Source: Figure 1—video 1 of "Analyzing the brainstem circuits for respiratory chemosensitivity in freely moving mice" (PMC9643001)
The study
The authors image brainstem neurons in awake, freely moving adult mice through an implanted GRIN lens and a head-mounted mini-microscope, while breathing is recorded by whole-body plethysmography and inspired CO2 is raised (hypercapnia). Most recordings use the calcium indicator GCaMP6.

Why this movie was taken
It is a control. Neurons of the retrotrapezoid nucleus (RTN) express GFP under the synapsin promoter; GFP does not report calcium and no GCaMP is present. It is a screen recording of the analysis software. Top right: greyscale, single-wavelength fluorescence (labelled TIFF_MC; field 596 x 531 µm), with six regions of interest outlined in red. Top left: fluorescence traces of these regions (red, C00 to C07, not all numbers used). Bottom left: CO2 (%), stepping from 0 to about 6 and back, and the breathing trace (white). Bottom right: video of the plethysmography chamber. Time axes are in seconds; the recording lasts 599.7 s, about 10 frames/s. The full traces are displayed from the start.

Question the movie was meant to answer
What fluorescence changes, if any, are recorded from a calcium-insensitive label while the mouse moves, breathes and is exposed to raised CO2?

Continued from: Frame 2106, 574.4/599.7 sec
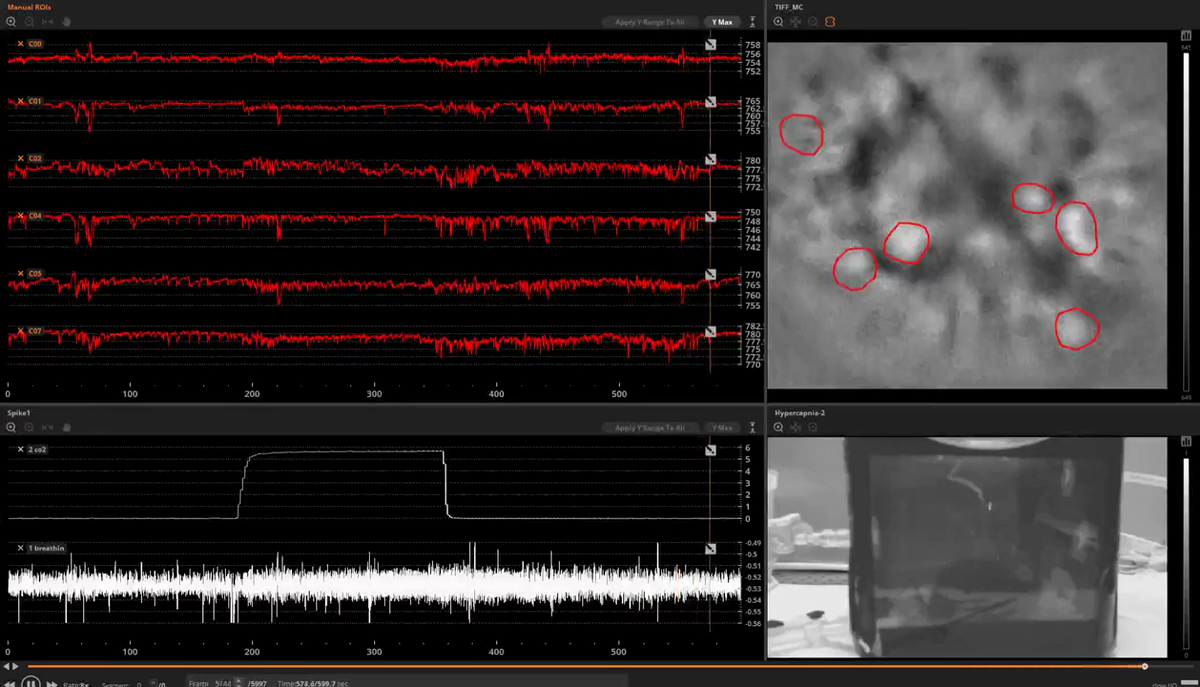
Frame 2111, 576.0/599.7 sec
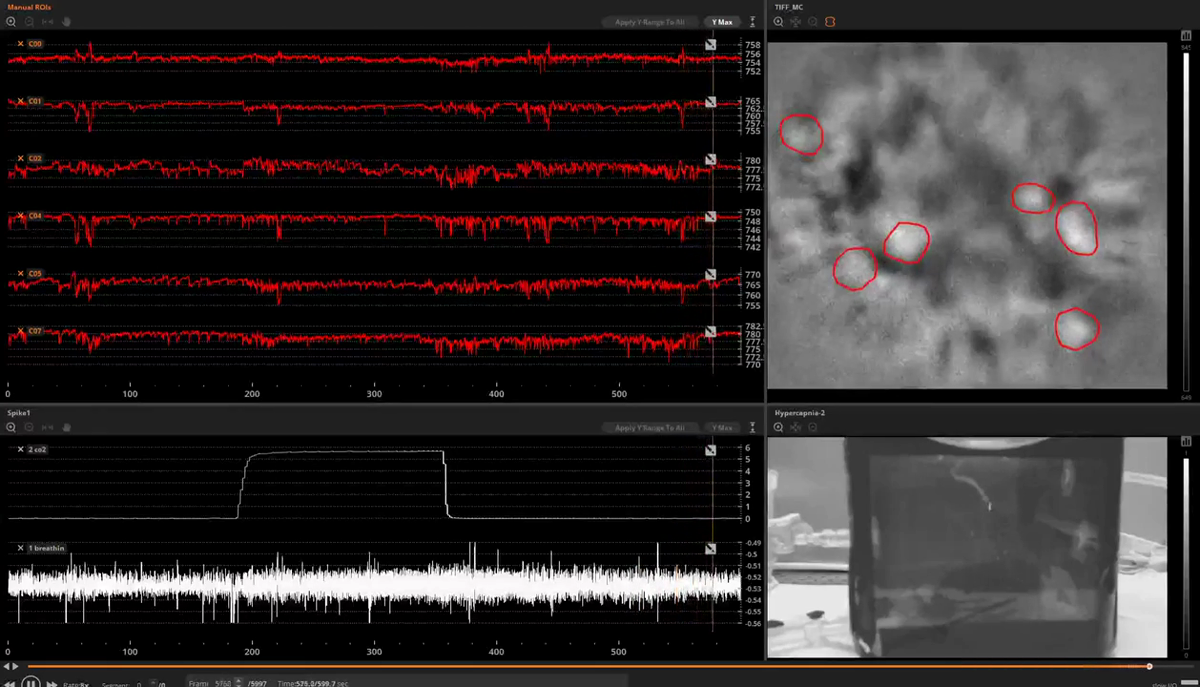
The brainstem tissue springs most of the way back under the lens within about 1.6 s, with inspired CO2 still at 0%. The fastest part comes first: within roughly the first 0.8 s, a bright profile returns to the outermost outline and the patches at the field's lower edge re-form. After that the lower patches hold, but the outermost profile dims slightly and the dark patch beside it changes shape again, so this side has not fully settled. Cells on the opposite side stay in register throughout. Fast recoil with a less stable end fits soft medulla relaxing against a rigid lens, as after the earlier slips.

The mouse stays low and the head cable shifts only slightly, so release of a head posture is plausible but not shown.

The matching recovery lies just after 552 s in the traces, because the displayed tissue trails the clock by about 22 s: there C01, C04 and C05 climb back within seconds as C00's rise collapses. Traces at the cursor itself are quiet because they belong to a later moment. Each strong slip has therefore moved the measured signals, in the same cells and with the same signs.

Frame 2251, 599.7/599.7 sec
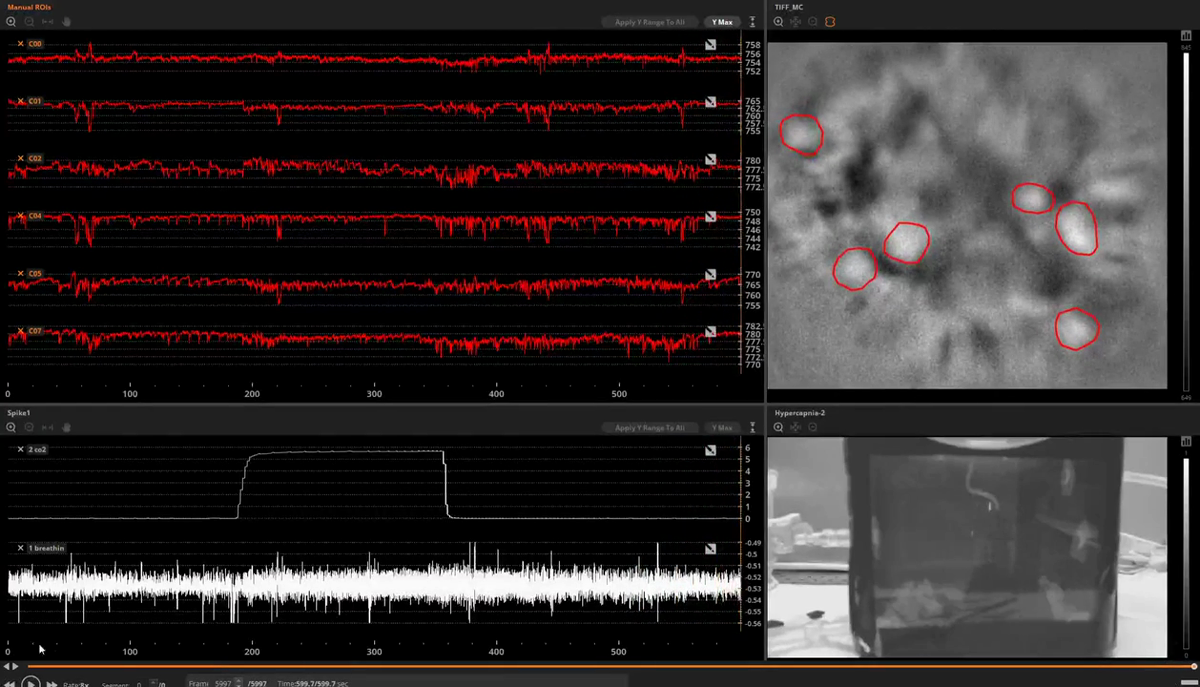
The labelled brainstem tissue makes a few last small shifts and then comes to rest against the lens, with inspired CO2 at 0%. At first the outermost profile still dims and refills and the dark patch beside it keeps changing shape; after that every cell holds its place to the end. The cells on the opposite side stay in register. These small shifts match the narrow C04 dips recorded at about 558-563 s, since the displayed tissue trails the clock until the recording ends.

The animal also quietens. The breathing band narrows over the last 40 s and is back near its pre-CO2 width by the end, and the traces are steadier than at any earlier time. Tissue stability therefore follows the calm of the mouse, as expected if movement drives the shifts. C00, C01 and C04 run nearly flat and C05 climbs gently. Traces ending close to their starting levels argue against appreciable bleaching or cell loss.

Across the recording, GFP shows no consistent shared response to CO2. It does show reversible, mixed-sign changes before, during and after CO2, and the large ones come with tissue slips. Timing or repetition alone therefore cannot establish chemosensory firing in GCaMP data; evidence that the cell stayed in place and in focus is also needed.

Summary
The RTN near the ventral medullary surface helps match breathing to CO2: from other work, many of its neurons sense CO2/H+ and excite the respiratory network (PMC11376338). Here its neurons carry GFP, which does not report their firing. Inspired CO2 rose from about 188 s, held near 5.6%, and fell near 357 s. The breathing band widened modestly during CO2, consistent with a ventilatory response though movement may contribute. It was widest at about 340-400 s and returned near its starting width only in the last 20 s.

The labelled cells mostly held their places, but the tissue slipped strongly and sprang back: at 55 and 67 s before CO2, at 222 s during it, and at 425, 440 and 552 s afterwards, with partial slips between. The last is displayed at 574 s, because the tissue view falls behind the clock from about 460 s. C04, the outermost cell, and C01, on the opposite side, dipped in every strong slip, while C00 rose. The mouse reared during the slips at 67 and 222 s but lay low in others. The tissue also switched between two resting positions for tens of seconds, moving C02 up and C01 down. Cells kept their contrast to the end, arguing against appreciable bleaching.

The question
The calcium-insensitive label gave reversible dips of about 1% of displayed intensity, smaller rises in C00, steps in C02 and C01, and slower drifts in C05 and C07. For C01, 1% is about a third of its contrast above the field. The movie answers clearly that such changes occur without calcium reporting. Dips came before, during and after CO2, with the same signs each time. Comparing 440.2 s with 13.6, 307.2 and 599.7 s shows displacement and return; 221.8-224.8 s shows the same under steady CO2.

The cause is answered for the large events and for the C02 and C01 steps: they change with the tissue's position. What moves the tissue is answered only partly, since rearing fits some slips and not others. Small CO2-linked optical effects remain possible, and changes shared by the whole field are removed because its average is held constant. One animal and one CO2 step cannot set a general artefact limit.

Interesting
1. One side of the tissue slips repeatedly while the other stays in register, yet C00 and C01 on that stable side brighten and dim. The medulla may be anchored unevenly, so that one side shifts sideways and the other changes depth. The asymmetry is clear; a depth change is moderately likely. Test with head accelerometry, focal stacks and histology around the lens.

2. C02 steps up and C01 down within about a second at CO2 onset, and C02 falls at about 290 s with CO2 unchanged. The tissue flips position at both moments, and the same position with the same signs occurs at 100-125 s without CO2. Confidence is high that this is displacement; why it fell at gas onset is open. Test with repeated gas switches, including a switch to CO2-free gas.

3. With the tissue in the same position, all six cells are slightly dimmer during CO2 than before, and most do not recover when CO2 is removed; C05 and C07 regain their levels only as the mouse calms. Slow defocus or a blood effect could do this; other work reports that vessels at the RTN surface constrict in CO2 (PMC7521922), which would predict brightening instead. Confidence is low. Test with labelled vessels and a second-colour reference.

4. The breathing band widens further before CO2 is removed and stays wide long after, as the traces become noisier. Movement or arousal is more likely than slow CO2 clearance alone. Confidence is moderate. Test by measuring breath rate and tidal volume in still periods, with EEG and expired CO2.

